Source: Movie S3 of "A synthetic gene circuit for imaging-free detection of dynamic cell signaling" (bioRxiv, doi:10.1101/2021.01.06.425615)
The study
The authors build READer, a synthetic gene circuit in NIH3T3 mouse fibroblasts. An Erk-responsive FOS promoter drives a KTR-Gal4-VP64 transcription factor, which Erk activity sends out of the nucleus; in the nucleus it can drive a destabilized GFP. The circuit is designed to respond to pulses of Erk activity rather than constant high or low activity.

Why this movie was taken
To follow Erk activity and circuit output in the same live cell. A READer clonal line also carries ErkKTR-mScarlet, a reporter that leaves the nucleus when Erk is active. Cells were kept overnight in growth factor-free medium, then given constant 10% serum at time 0. Close-up of one representative cell in greyscale: ErkKTR-mScarlet left, GFP right. Plots below grow with time: nuclear KTR (%; titled 'Erk Activity', but lower values mean higher Erk activity) and GFP intensity (AU). 20X air objective, every 3.5 min; the legend says 48 h, but the plots end near 33 h. No scale bar.

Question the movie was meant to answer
How do Erk activity and GFP level each change over time in one cell under constant serum, and are they related?

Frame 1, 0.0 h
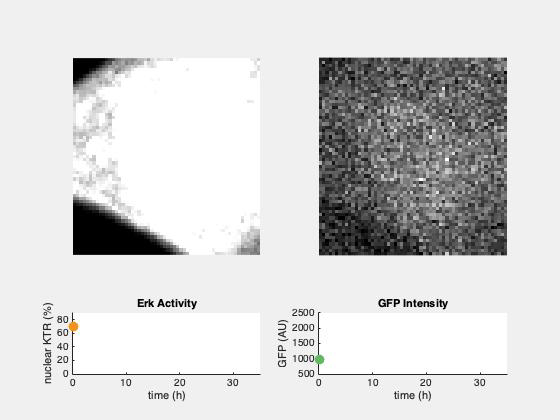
This fibroblast has just come out of overnight growth factor starvation, and its Erk is probably mostly inactive: about 70% of ErkKTR-mScarlet is nuclear by the plot, as expected when the reporter is unphosphorylated. The mScarlet display is saturated across the cell body, so the nucleus cannot be made out and the plot has to carry this reading.

Serum growth factors normally act through receptors, Ras, Raf and Mek to activate Erk. In READer, active Erk has two opposing effects. It switches on the FOS promoter, so the cell makes KTR-Gal4-VP64, but it also drives that protein out of the nucleus, away from the GFP gene. With Erk steadily low, the factor could stay nuclear but little is made; with Erk steadily high, it is made but kept out. Only a rise followed by a fall should let accumulated factor enter the nucleus and drive GFP, which is destabilized and so should fade once transcription stops.

GFP fits the idle state: it plots just under 1000 AU, and the cell is only faintly brighter than the empty background. The signal is strongest over the middle of the cell, so bleed-through from nuclear ErkKTR-mScarlet or slight GFP leak probably adds to autofluorescence. The test is whether constant serum yields steady or pulsatile Erk activity in this cell, and whether GFP follows the falls in Erk activity.

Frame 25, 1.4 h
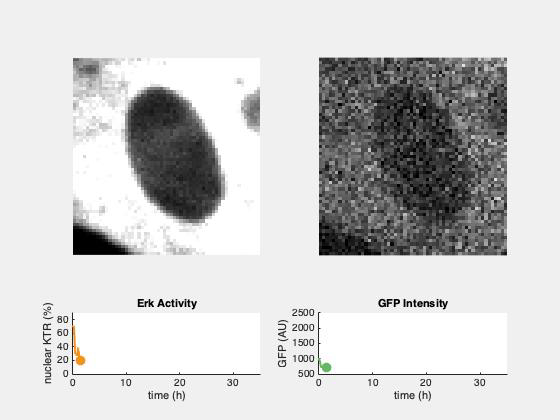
Serum has strongly activated Erk. Nuclear ErkKTR-mScarlet falls from about 70% to 60% by 0.2 h, then to about 30% by 0.5 h, leaving a dark nucleus inside a still saturated cytoplasm. This speed fits phosphorylation-driven export of existing reporter, with no need for new protein. The brief rise to about 40% near 0.9 h is doubtful as an Erk dip: the nucleus stays dark while deeply indented, so the measured region may have included cytoplasm. By 1.4 h the nucleus is a smooth oval and the value is about 20%, meaning Erk remains highly active.

READer should now be loading: the FOS promoter is probably making KTR-Gal4-VP64, which Erk holds outside the nucleus. GFP accordingly does not rise, slipping to about 700 AU. Within about 0.6 h its channel loses roughly half its display brightness over the nucleus, in step with reporter export, yet it stays unchanged over the cytoplasm. Decay of leaked GFP should be slower and should dim both, so most of the lost nuclear signal was probably mScarlet bleed-through.

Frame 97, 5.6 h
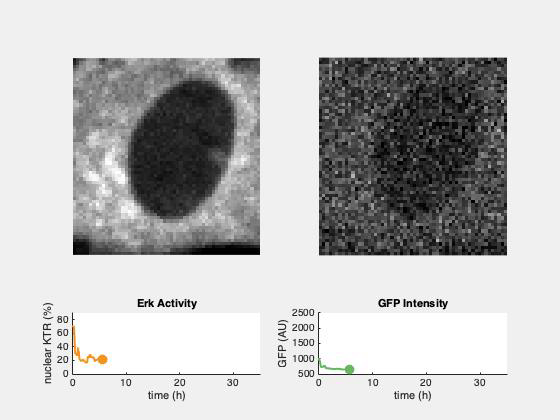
Erk stays highly active: serum has not produced just a brief burst, and this cell now holds a plateau. Nuclear ErkKTR-mScarlet stays near 20%, and the nucleus remains dark against the cytoplasm throughout. The one excursion, from about 17% near 2.5 h to about 27% near 3.2 h and back to 20% by 4.2 h, is weak evidence for an Erk dip. The nucleus does not brighten; instead the cytoplasm dims sharply between 2.1 and 2.8 h, which by itself would raise the nuclear fraction. The cell may have spread and thinned there, or lost some reporter.

GFP stays flat, easing from about 700 to 650 AU, with no output after the excursion. This fits READer's "high Erk, no output" state, in which KTR-Gal4-VP64 is probably made but kept out of the nucleus. The factor itself is not imaged, so poor FOS induction could look the same; a GFP rise after a real, sustained fall in Erk would argue against that.

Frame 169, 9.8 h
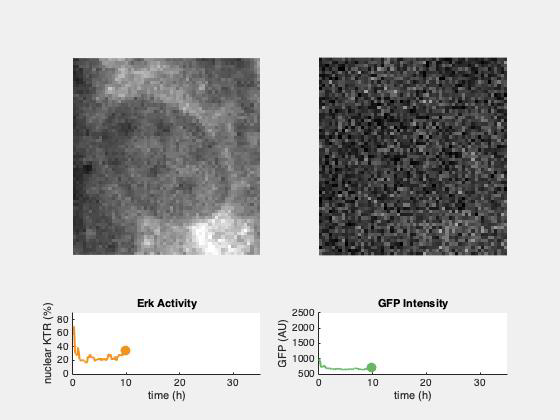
Serum is still present, but Erk activity has dipped in this cell, further than at any time since the initial response. From 9.2 to 9.7 h, nuclear ErkKTR-mScarlet climbs from about 27% to 38%, and by 9.8 h it has only begun to ease, to about 34%. The nucleus itself nearly doubles in brightness while much of the cytoplasm dims, as expected if dephosphorylated reporter is imported. Dark patches, probably nucleoli that exclude the reporter, are resolved inside the nucleus, which argues against simple defocus. A smaller lapse came earlier, near 6.6 h: the value reached about 30% and the nucleus brightened for about half an hour while the cytoplasm did not dim, before reporter left again by 7.3 h. The cell was shifting and its nucleus turning then, so that one is less certain.

Because the stimulus was not withdrawn, these falls probably arise within the cell, perhaps through negative feedback or receptor downregulation.

KTR-Gal4-VP64 that accumulated earlier may now be entering the nucleus. GFP reads only about 700 AU, and its nuclear shadow fades as ErkKTR returns, so even this slight rise could be bleed-through. True output would lag, since GFP must be transcribed, translated and matured.

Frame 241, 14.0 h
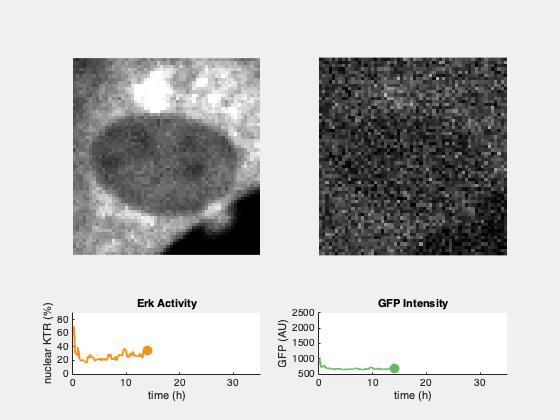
Erk reactivates quickly, so the dip near 9.7 h was only a short lapse. Nuclear ErkKTR-mScarlet falls back to about 25% by 10.2 h, and the nucleus darkens as the cytoplasm brightens, fitting renewed export of reporter. Reactivation is incomplete, however: the value wavers between about 25 and 32% instead of returning to the earlier 20% floor. After a low of about 24% near 13.0 h, Erk activity slips again in two steps. The nuclear value rises to about 37% by 13.4 h as the nucleus brightens and its probable nucleoli reappear, drops to 28% near 13.7 h, and is back near 34% at 14.0 h. The cell also changes shape and its nucleus reorients, so movement may add to the smaller wobbles.

GFP shows no lasting output, staying at about 650-700 AU. Its tiny rise near 10 h peaked with the dip and vanished with it; lacking the lag expected of new GFP, it was probably bleed-through. A partial, brief dip may admit too little KTR-Gal4-VP64 for too short a time to drive detectable GFP, though poor loading remains possible.

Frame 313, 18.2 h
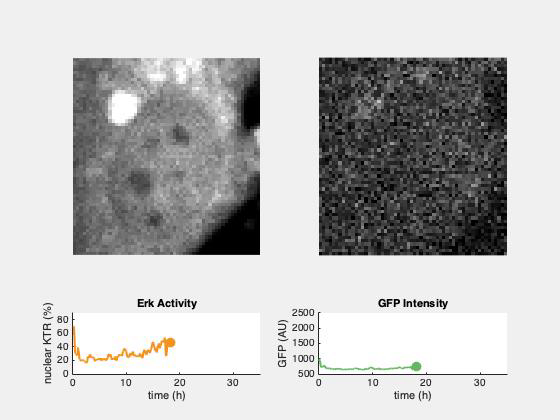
Under unchanged serum, Erk has gone from a drifting plateau to pulsing on a falling baseline. Nuclear ErkKTR-mScarlet climbs from about 34% to the mid-40s by roughly 15 h, dips to 34% at 15.4 h as the nucleus darkens, then rises to about 50% soon after 16.8 h. The clearest pulse follows: by 17.5 h the nucleus is sharply dark at about 28%, yet by 18.2 h it nearly matches the cytoplasm, at 46%. Export and return within about an hour fit rapid phosphorylation and dephosphorylation of existing reporter. Fluctuating receptor input or negative feedback could probably produce such pulses.

Each lapse should let KTR-Gal4-VP64 into the nucleus, and each pulse may add more through FOS. GFP, however, creeps only to about 750 AU. It dips with reporter export at 17.5 h and recovers with its return, without lag, so most of this change is probably bleed-through. Convincing output has yet to appear.

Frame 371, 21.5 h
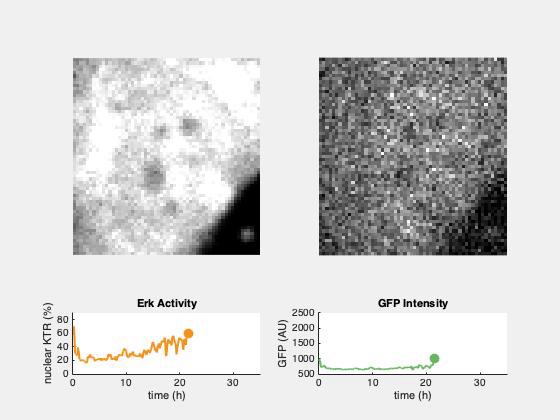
Erk keeps pulsing under constant serum, and its activity between pulses has fallen to the lowest level since early stimulation. Nuclear ErkKTR-mScarlet reaches about 55% at 18.7 h, drops to about 28% near 19.4 h as the nucleus turns sharply dark, and is back near 50% by 19.8 h. Two weaker reactivations follow, to about 36% near 20.6 h and 42% near 21.1 h, with the nucleus only moderately darker than the cytoplasm, before the value climbs to nearly 60%. READer is thus meeting repeated rises and falls, which should renew KTR-Gal4-VP64 through FOS and then admit it to the nucleus.

GFP first wavers with reporter localization, then jumps from about 780 to nearly 1000 AU between 20.9 and 21.5 h, its largest rise so far. This could be the start of output, but mScarlet brightens at the same time across nucleus and cytoplasm, probably because the cell thickened or gained reporter. Bleed-through could therefore contribute, especially since GFP also plotted near 1000 AU at time 0. A continued rise without matching mScarlet would be stronger evidence.

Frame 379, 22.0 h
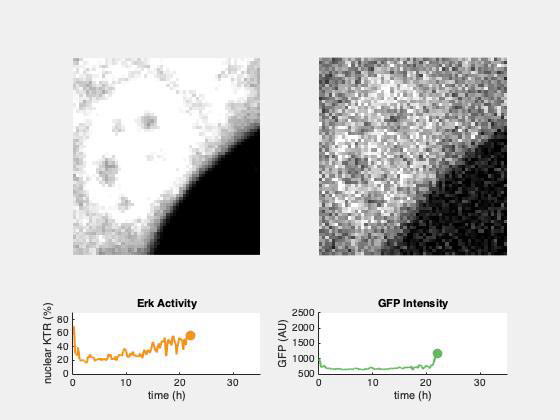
READer is now probably producing GFP as Erk stays low after its recent pulses. GFP climbs from about 1000 to nearly 1200 AU by 21.9 h, then levels slightly at 22.0 h, while nuclear ErkKTR-mScarlet holds or eases from about 60 to 57%. Reporter return to the nucleus therefore cannot by itself explain the continued rise. GFP also now exceeds its time 0 level although nuclear ErkKTR was higher then, near 70%. This strengthens the case that the jump at 21.5 h was early output, probably from KTR-Gal4-VP64 made during pulses and admitted during the lapses.

The GFP signal is strongest in the nucleus and spares the probable nucleoli. Small GFP could diffuse there, but ErkKTR shows the same pattern, and the nucleus brightens in its channel too, to saturation. Bleed-through thus remains a partial contributor. The cell margin also draws in toward the nucleus, so thickening may be concentrating both signals.

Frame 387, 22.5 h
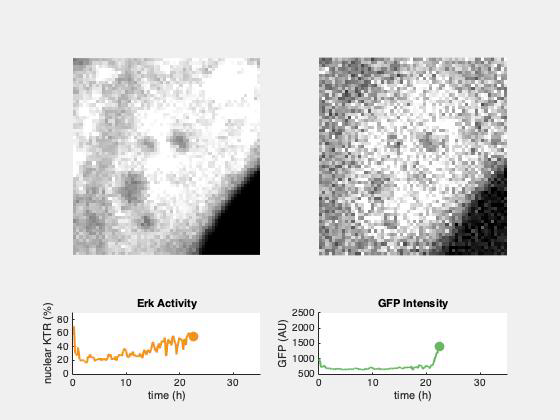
READER's output now looks genuine: the cell makes destabilized GFP faster than it degrades it. GFP rises from about 1170 to nearly 1400 AU in half an hour, continuing the climb that began near 21 h. ErkKTR-mScarlet meanwhile dims out of saturation in both nucleus and nearby cytoplasm, and its nuclear value eases from a brief 60% to about 55%. This is the separation the earlier notes lacked. Bleed-through should have fallen with mScarlet, and cell thickening should have raised both signals. The cell margin also keeps its distance from the nucleus, so it is no longer drawing inward.

Erk remains fairly low, and the slight nuclear loss is too small to call a new pulse. KTR-Gal4-VP64 made during the recent pulses is therefore probably still in the nucleus driving GFP. GFP still spares the probable nucleoli, fitting a small protein that diffuses into the nucleus. The onset near 21 h comes about an hour and a half after Erk fell back from its strong pulse near 19.4 h, a plausible expression lag. The weaker pulses near 20.6 and 21.1 h are probably too recent to have started the climb, though they may help sustain it.

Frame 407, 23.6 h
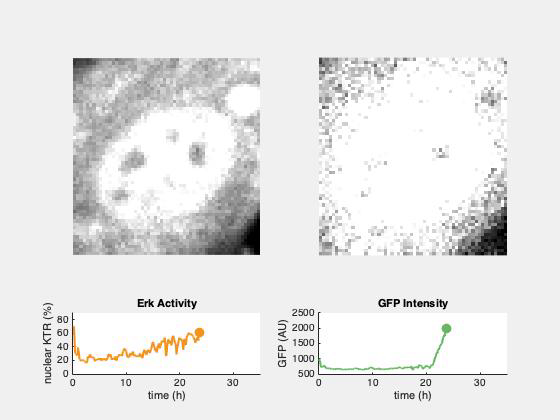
READER is now in strong output, and GFP synthesis keeps outpacing degradation even through a small Erk pulse. Nuclear ErkKTR-mScarlet falls from about 55% to 47% by 22.9 h, leaving the nucleus darker than the cytoplasm. After a second small loss near 23.4 h, it returns to about 61% by 23.6 h, with a nucleus sharply brighter than the cytoplasm, so Erk activity is again as low as just before the pulse, its lowest since early stimulation. The slight nuclear loss I dismissed at 22.5 h was therefore probably the start of this pulse.

GFP climbs throughout, from about 1400 to 2000 AU, even while the nucleus loses reporter. A compartment beside the nucleus, probably a lysosome or aggregate, is bright with mScarlet yet dark in GFP. Both observations make bleed-through a minor contributor, although part of the last step, about 250 AU in ten minutes as ErkKTR re-enters the nucleus, is too abrupt to be all new GFP.

The pulse probably removed only part of the nuclear KTR-Gal4-VP64, while existing GFP mRNA and maturing protein sustained the rise. It may also have renewed the factor through FOS, and the deeper Erk fall should now favour its nuclear return.

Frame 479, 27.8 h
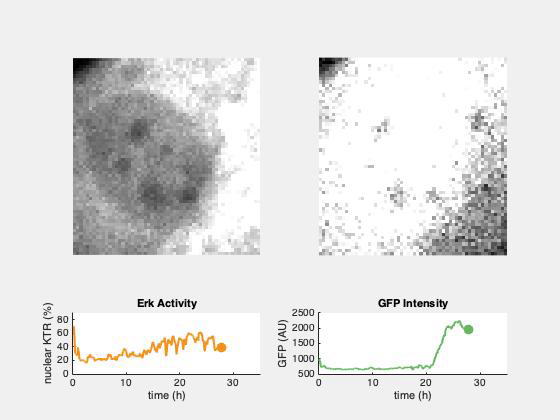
READER's output first slows and then begins to fall, as Erk reactivates after its low point. Nuclear ErkKTR-mScarlet drops from about 61% to about 33% near 24.7 h, recovers to about 54% by 25.7 h and 56% near 26.1 h, then falls to about 34% by 26.6 h. The nucleus itself turns sharply dark at 24.7 and 26.6 h, supporting two bouts of reporter export. The value then stays mostly at 36-42%, although the nucleus brightens considerably by 27.1 h. Very bright surrounding signal, from thick cytoplasm or a neighbouring cell, may be lowering that percentage and hiding a partial lapse.

GFP appears to stall near 2000 AU during the first bout, but reporter leaving the nucleus also removes bleed-through, enough to hide a rise of about 100 AU. GFP was therefore probably still rising, only more slowly. It creeps to about 2200 AU near 26 h, then declines to about 1950 AU. Lost bleed-through explains only a small part of this decline, which persists as the nucleus brightens again, so destabilized GFP is probably now decaying faster than it is made. Given the lag between transcription and GFP, export of KTR-Gal4-VP64 in the first bout may have caused the fall as much as the second. The loss is modest, so remaining mRNA, nuclear factor or slow GFP decay could be holding the level up. These new pulses may also reload the factor through FOS.

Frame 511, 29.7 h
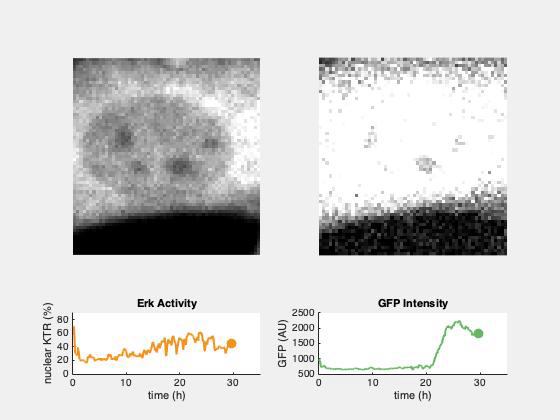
Erk fires another brief pulse and then lapses again, and READer's GFP output stops falling. Nuclear ErkKTR-mScarlet drops from about 39% to 31% by 28.6 h, when the nucleus turns sharply dark with a crisp edge. It recovers to about 42% by 29.0 h and 44% by 29.7 h as the nucleus brightens, so export and return again fit within about an hour.

GFP falls from about 1950 to 1750 AU through the pulse, then holds near 1800 AU. Part of the dip may be lost bleed-through, but GFP rebounds little when ErkKTR returns, so most of the loss is probably real decay. From the peak near 26 h, the signal above baseline has lost less than a third. That would imply continued synthesis if this GFP has the 2 h half-life given for one common destabilized form (PMC1904198), but estimates for that form range up to 10 h (PMC6359690), so slow decay alone could keep much of the signal. The levelling itself, after a steady fall, is better evidence that returning KTR-Gal4-VP64 is again supporting synthesis.

The last slight GFP rise is weak evidence for renewed output: the cell margin now lies close to the nucleus, so cell thickening could contribute.

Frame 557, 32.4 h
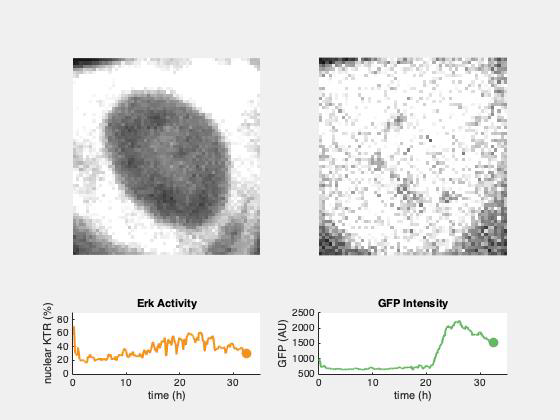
Erk activity is climbing again under constant serum, and READer's output keeps running down. Nuclear ErkKTR-mScarlet falls from about 44% to 37% by 30.3 h, holds at 36-39% until 31.6 h, then slides to about 30%. The nucleus itself darkens through 31.9 h, which supports real reporter export. The last step is less certain: the surrounding cytoplasm brightens to saturation while the nucleus becomes smaller but no darker, so the cell may have contracted and thickened, lowering the nuclear fraction.

GFP resumes falling, from about 1800 to 1500 AU, so the slight rise at 29.7 h was not lasting output. Its uptick at 32.4 h fits thickening too. Export of KTR-Gal4-VP64 is probably cutting transcription, but only about a quarter of the signal above baseline is lost in 2.7 h, so either some synthesis continues or this GFP decays slowly.

In this cell, output has followed lapses and pulses, not the early high-Erk plateau, as designed, though the correlation alone does not prove causation.

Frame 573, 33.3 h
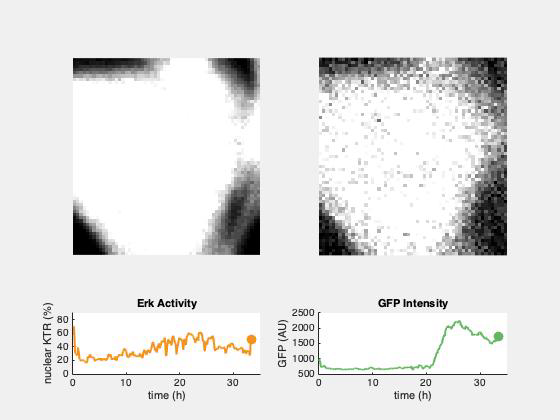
The cell is probably entering mitosis. It contracts over most of an hour: its margins draw in, the nucleus becomes smaller and rounder, and the cytoplasm saturates with ErkKTR-mScarlet. Until 33.1 h the reporter remains excluded, with nuclear values wavering between about 28 and 35%. Then the nuclear boundary disappears within a single 3.5 min interval near 33.2 h, and the value climbs to about 50% within about 7 minutes, as expected if the nuclear envelope breaks down and the pools mix. Chromosomes are not labelled and saturation could hide a nucleus, so rounding before death or detachment remains possible.

This jump should not be read as an Erk lapse: without a nuclear barrier, ErkKTR cannot report Erk activity. The contraction suspected at 32.4 h was probably early rounding, which weakens that last apparent Erk rise.

GFP edges from about 1500 to 1600 AU as the cell thickens, then steps up to about 1700 AU just as ErkKTR floods the nuclear region. Thickening and bleed-through therefore probably explain the rise better than new READER output.

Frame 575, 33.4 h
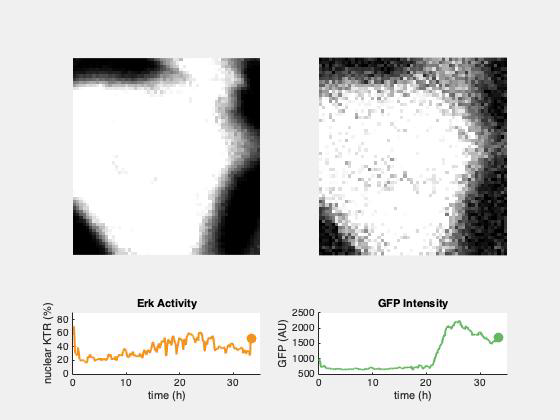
The cell keeps rounding up, probably for mitosis. In about 7 minutes its margin retracts further on one side, and the broad extension there shrinks to a dim remnant, as expected when a fibroblast loosens its adhesions before division. No nuclear boundary reappears, and nuclear ErkKTR-mScarlet stays at 50-52%, fitting a pool still mixed after envelope breakdown. A brief Erk-driven import would not abolish the boundary, so I still would not read this value as Erk activity. A small central patch dims slightly in GFP, with a few dimmer ErkKTR spots nearby. Condensed chromosomes that exclude both proteins could cause this, but near saturation it is weak evidence, and no division is seen.

GFP stops rising and holds near 1700 AU, so there is no sign of renewed READER output. Transcription is generally suppressed in mitosis, so the circuit is probably paused here, with existing GFP simply concentrated in the rounding cell.

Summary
In READer, active Erk switches on KTR-Gal4-VP64 through the FOS promoter but also exports that factor from the nucleus, so GFP output should need high Erk followed by low Erk. Serum activated Erk within about 0.5 h: nuclear ErkKTR fell from about 70% to 30%, then held near 20% for hours. GFP stayed near 650-700 AU through this plateau. Erk lapsed briefly near 6.6 h and more clearly near 9.7 h (38%), without clear output. From about 13 h its activity drifted down, and between about 15 and 21 h it pulsed on this falling baseline, with nuclear ErkKTR swinging between about 27% and the mid-50s. GFP began a sustained rise near 21 h, about 1.5 h after Erk fell back from a strong pulse at 19.4 h, and peaked near 2200 AU around 26 h. Further pulses near 24.7, 26.6 and 28.6 h came as Erk partly reactivated, and GFP fell unevenly to about 1500 AU by 32 h. The cell then rounded and lost its nuclear boundary near 33.2 h, probably entering mitosis, so ErkKTR no longer reports Erk.

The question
Partly answered. The movie clearly shows that constant serum does not give constant Erk activity: an early plateau (1.4-9 h) gives way to decline and pulses (from about 13 h), then partial reactivation (25-32 h). GFP is related to this history. It is off during the plateau (5.6 h), rising when Erk is low after pulses (22.0 h), and falling after Erk recovers (27.8 h). True output follows the slow fall and recovery better than individual pulses, with a delay. The small GFP wobbles that match individual pulses without lag are probably mScarlet bleed-through. Causation is not shown: this is one cell, KTR-Gal4-VP64 is not imaged, and bleed-through, thickness changes and probable mitosis blur parts of the traces.

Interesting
1. The 9.7 h lapse gave no clear output, and GFP rose only after hours of deeper lapses. READer may need Erk to stay low enough for long enough, or more loading by pulses. Moderately sure. Optogenetic Erk control with varied dip depth and duration, while imaging tagged KTR-Gal4-VP64, would separate these.

2. Clear Erk pulses appeared only after about 14 h, with export and return often within an hour. Feedback, receptor loss, serum depletion or signals from neighbours could contribute. Confident in the pulses, unsure of the cause. Refreshing serum, blocking EGFR or release of its ligands, and following isolated cells would help.

3. Reporter export partly recovered for several hours before probable mitosis, and READER output was then falling. Cell-cycle stage might therefore shape Erk activity and output, or kinases that rise before mitosis might also act on ErkKTR. Very tentative, from one cell without a DNA marker. A histone marker with FUCCI and a Mek inhibitor control, aligning many cells to division, would test this and confirm mitosis.

